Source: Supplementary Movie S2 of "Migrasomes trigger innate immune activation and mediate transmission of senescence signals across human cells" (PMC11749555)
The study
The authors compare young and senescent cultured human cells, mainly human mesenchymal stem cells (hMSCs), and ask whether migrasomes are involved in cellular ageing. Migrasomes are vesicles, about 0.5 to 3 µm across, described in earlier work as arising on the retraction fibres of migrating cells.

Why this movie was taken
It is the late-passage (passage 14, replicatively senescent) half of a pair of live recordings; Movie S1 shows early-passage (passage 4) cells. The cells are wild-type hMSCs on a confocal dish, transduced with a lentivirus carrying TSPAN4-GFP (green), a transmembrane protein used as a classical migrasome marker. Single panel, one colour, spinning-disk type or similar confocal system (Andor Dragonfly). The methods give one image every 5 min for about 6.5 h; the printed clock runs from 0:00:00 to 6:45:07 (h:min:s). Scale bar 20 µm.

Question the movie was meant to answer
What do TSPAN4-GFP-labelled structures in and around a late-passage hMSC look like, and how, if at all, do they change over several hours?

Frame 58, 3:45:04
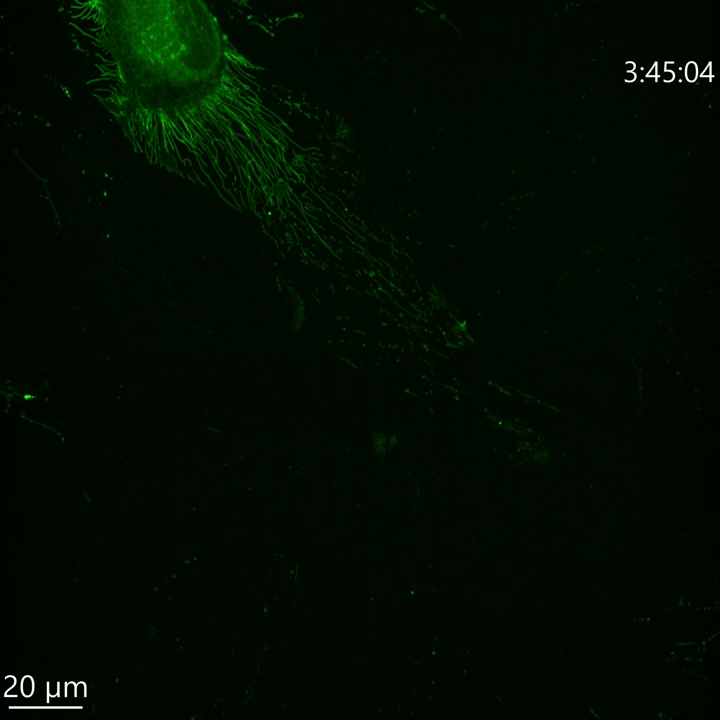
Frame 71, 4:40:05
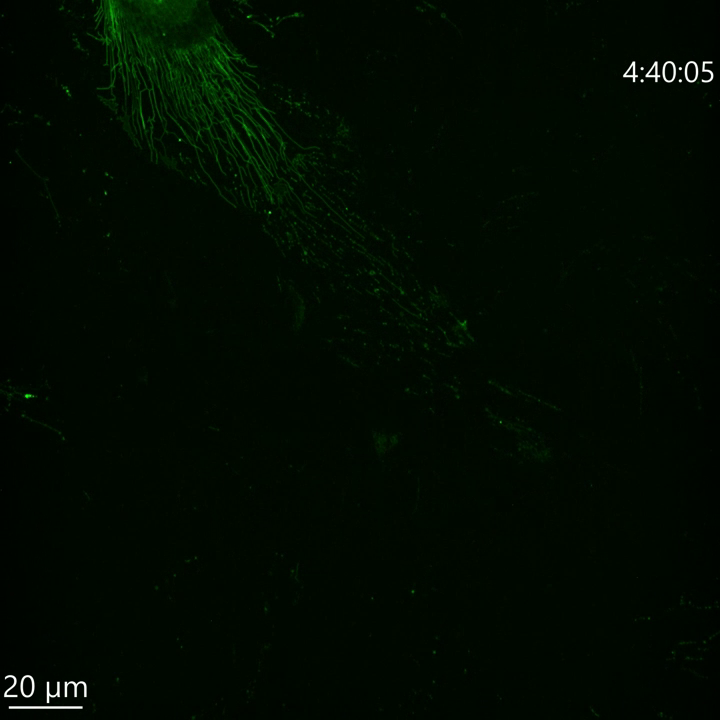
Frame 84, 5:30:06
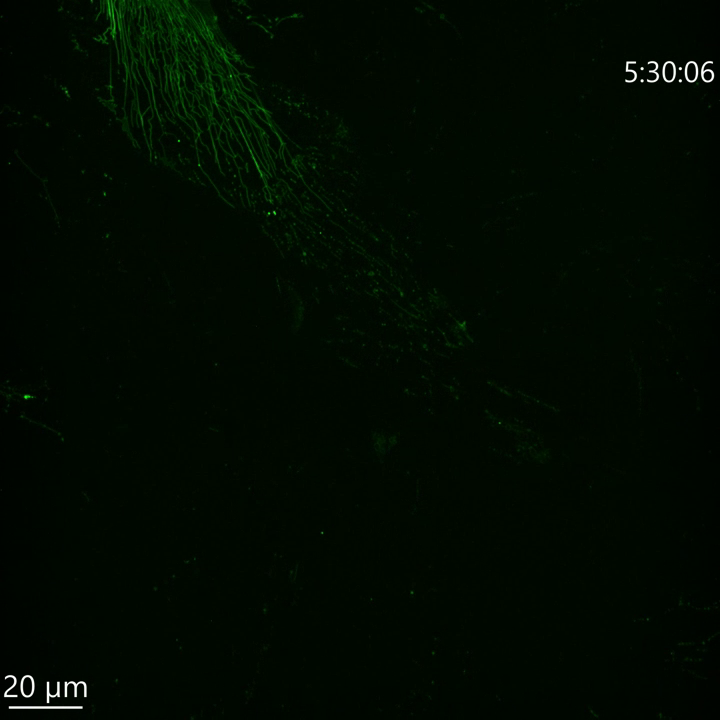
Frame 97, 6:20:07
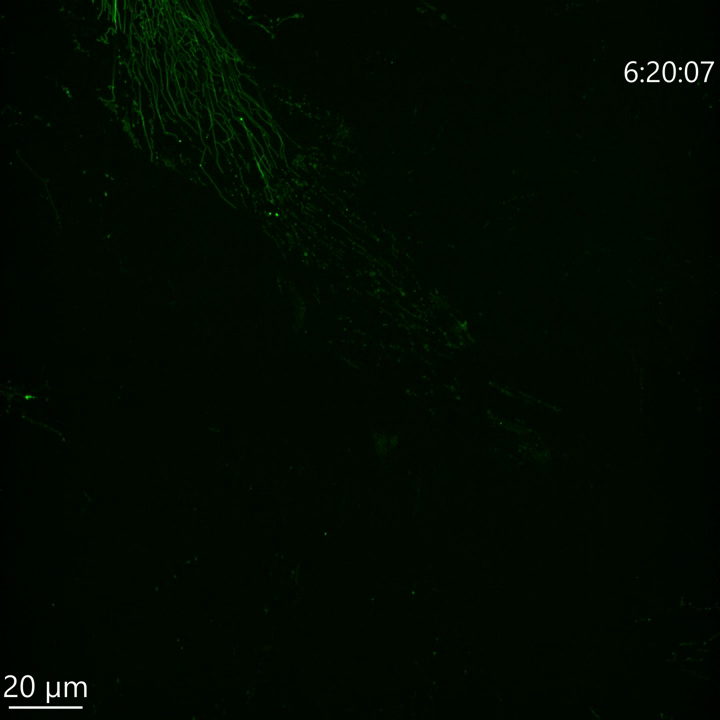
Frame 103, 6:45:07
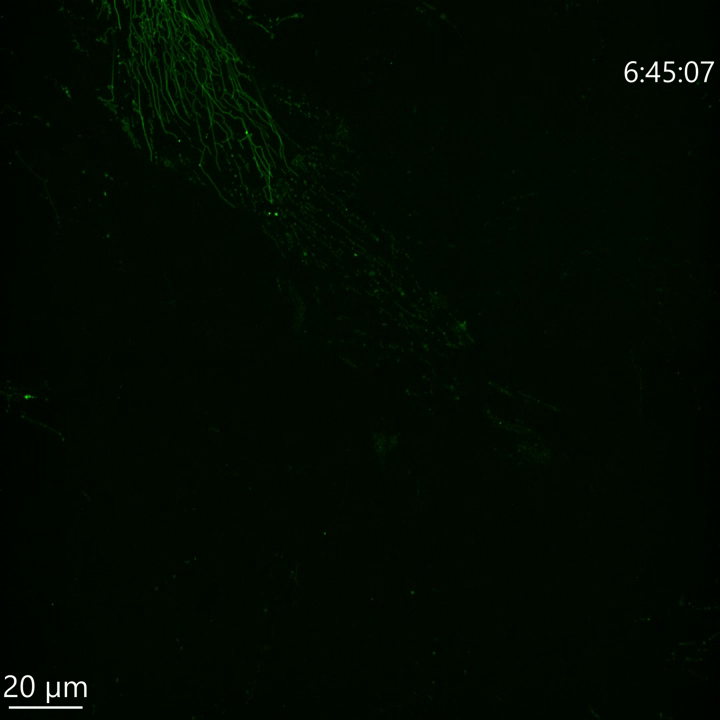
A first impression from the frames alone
The trail may act as a trap for drifting TSPAN4-positive particles. Seen: compact spots appear at full brightness at a fibre end by 3:05, on a corner fibre by 4:35, beside the first end spot by 5:25 and along a fibre by 6:05, and several then stay. Diffuse or short-lived bright material also appears beside the trail at 5:00 and near the old extension remnant at 5:20, and a spot lands on bare dish by 5:15. Inference: floating vesicles or debris are landing, and fibres may retain them. If so, spots on retraction fibres scored in still images as migrasomes could include captured material, which matters for counting. The numbers are too small to show a preference for fibres.

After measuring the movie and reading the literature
Bright particles suddenly appear on abandoned cell fibres
In one film of an ageing human stem cell, nine bright dots carrying a migrasome marker appear within one image step on the fibre trail the cell left behind, probably because drifting particles settle there, but a companion film shows similar dots settling mainly on bare dish, so a special fibre trap is not shown.

Against the strong claim first: one trail in one movie shows an excess of arrivals on fibres, the companion movie does not, and the decisive test needs a new experiment.

When a migrating cell moves off it leaves retraction fibres, and round TSPAN4-positive bodies on them are normally scored as migrasomes made there. The first reader proposed that some spots arrive from outside.

The sudden spots are real. In 10 of 10 bright cases, including the five named that persist, signal goes from near background to full brightness between consecutive distinct images. None is saturated, and neighbours keep their sharpness in 8 of 10. The movie has about 69 distinct images for 82 clock times, so some steps are 10 min. The one-image blob at 5:00 is present; the 5:20 material was not clear.

Landing is the best reading for most of the ten, by inference. Twelve traced spots in the early-passage movie, and one bright spot here, make the same step on bare dish, where no fibre supplies membrane. On the trail the evidence is mixed: the surrounding ring lost clear signal at two of nine spots and a third or more of the gain at two others. I ran no bleaching null. One spot moves along fibres. In-place growth is reported with gradual TSPAN4 recruitment, which is not seen, but 5-min sampling cannot exclude a fast version or sliding.

The trap is a separate and weaker claim. Here 9 of 10 bright arrivals fall on about 15% of the area, or 9 of 14 with dim ones, and injected spots are not found better on fibres. The list was curated by eye afterwards, and two of the nine are neighbours. In the companion movie 2 to 4 of 14 fall on fibres, which chance allows. Five of 15 bare-dish spots and none of 8 fibre spots left within an hour, but all five were in the other movie; other bare-dish spots stayed for hours. Debris shed near its own trail would give the same excess.

The source text passages, Fig 1, Fig S1 and the supplement do not describe landing. The nearest paper I opened shows CD63 vesicles associated with retraction fibres; another shows MSC migrasomes detaching. What remains is sudden late appearance of TSPAN4 particles on an abandoned trail: ten bright spots, nine on fibres, in one movie. Particle identity, source and any effect on the paper's counts are untested.

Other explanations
1. Fast in-place migrasome growth or TSPAN4 condensation, about 15% as the main source, more for single spots. For: spots lie on fibre ends and along fibres; ring loss at 3:05 and 4:35, partly at 3:40 and 4:55; PMC9950420 shows mobile puncta that coalesce. Against: TSPAN4 recruitment there is gradual; no dim stage in 10 of 10; same step on bare dish.
2. Sliding of a bright body along a fibre, about 12% as the main source. For: the 6:05 spot changes place along fibres. Against: several spots are on broken remnant or bare dish.
3. Focus jump, held frames, drift or compression, about 3%. For: sharpness drops at 4:35 and 6:25. Against: 8 of 10 keep neighbour sharpness and spots persist over distinct images.
4. For the S2 excess only: debris shed by this cell falling near its own trail. Not separable from trapping; S1 makes it at least as likely.

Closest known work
Nearest: PMC7190671 (opened, passages): CD63 vesicles left as deposits, by CLEM in linear trails and/or associated with retraction fibres, mostly immotile. Same: vesicles on fibres that are not fibre swellings. Differs: laid by the cell, mainly at its front. Left as new: sudden later appearance of TSPAN4-positive particles on an abandoned trail.
PMC9926842 (opened, passages): human MSC migrasomes mature on fibres, become free, some detach; retraction fibres capture migrating KG-1a cells. No vesicle capture in the passages read.
PMC9950420 (opened, passages): gradual TSPAN4 recruitment, the in-place rival.
PMC9091308 (opened, passages): EV-rich trails, attributed to shedding from protrusions.
PMC11103717 (opened, passages): counting protocol by morphology; no control for captured particles in the passages read.
PMC11081009 (opened, passages): migrasome classification; no capture result in the passage read.

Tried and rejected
Relative-threshold step detection picked up moving fibres and returning cells; its S1 total was not used as a landing count. A difference detector with injected spots replaced it, then hand curation. Saturation and drift rejected; focus rejected for 8 of 10. Earlier statement withdrawn: that S1 particles leave one dish position and appear at another; the first of three was still present when the other two appeared, and all left within 30-40 min. Fisher S2 against S1 runs from p = 0.0005 to 0.13 with the events included, so no age effect is claimed. Not run: bleaching null for the ring, blind curation, one brightness cut for both movies. Searches 15, 22, 26, 30, 36 and 38 found no direct report.

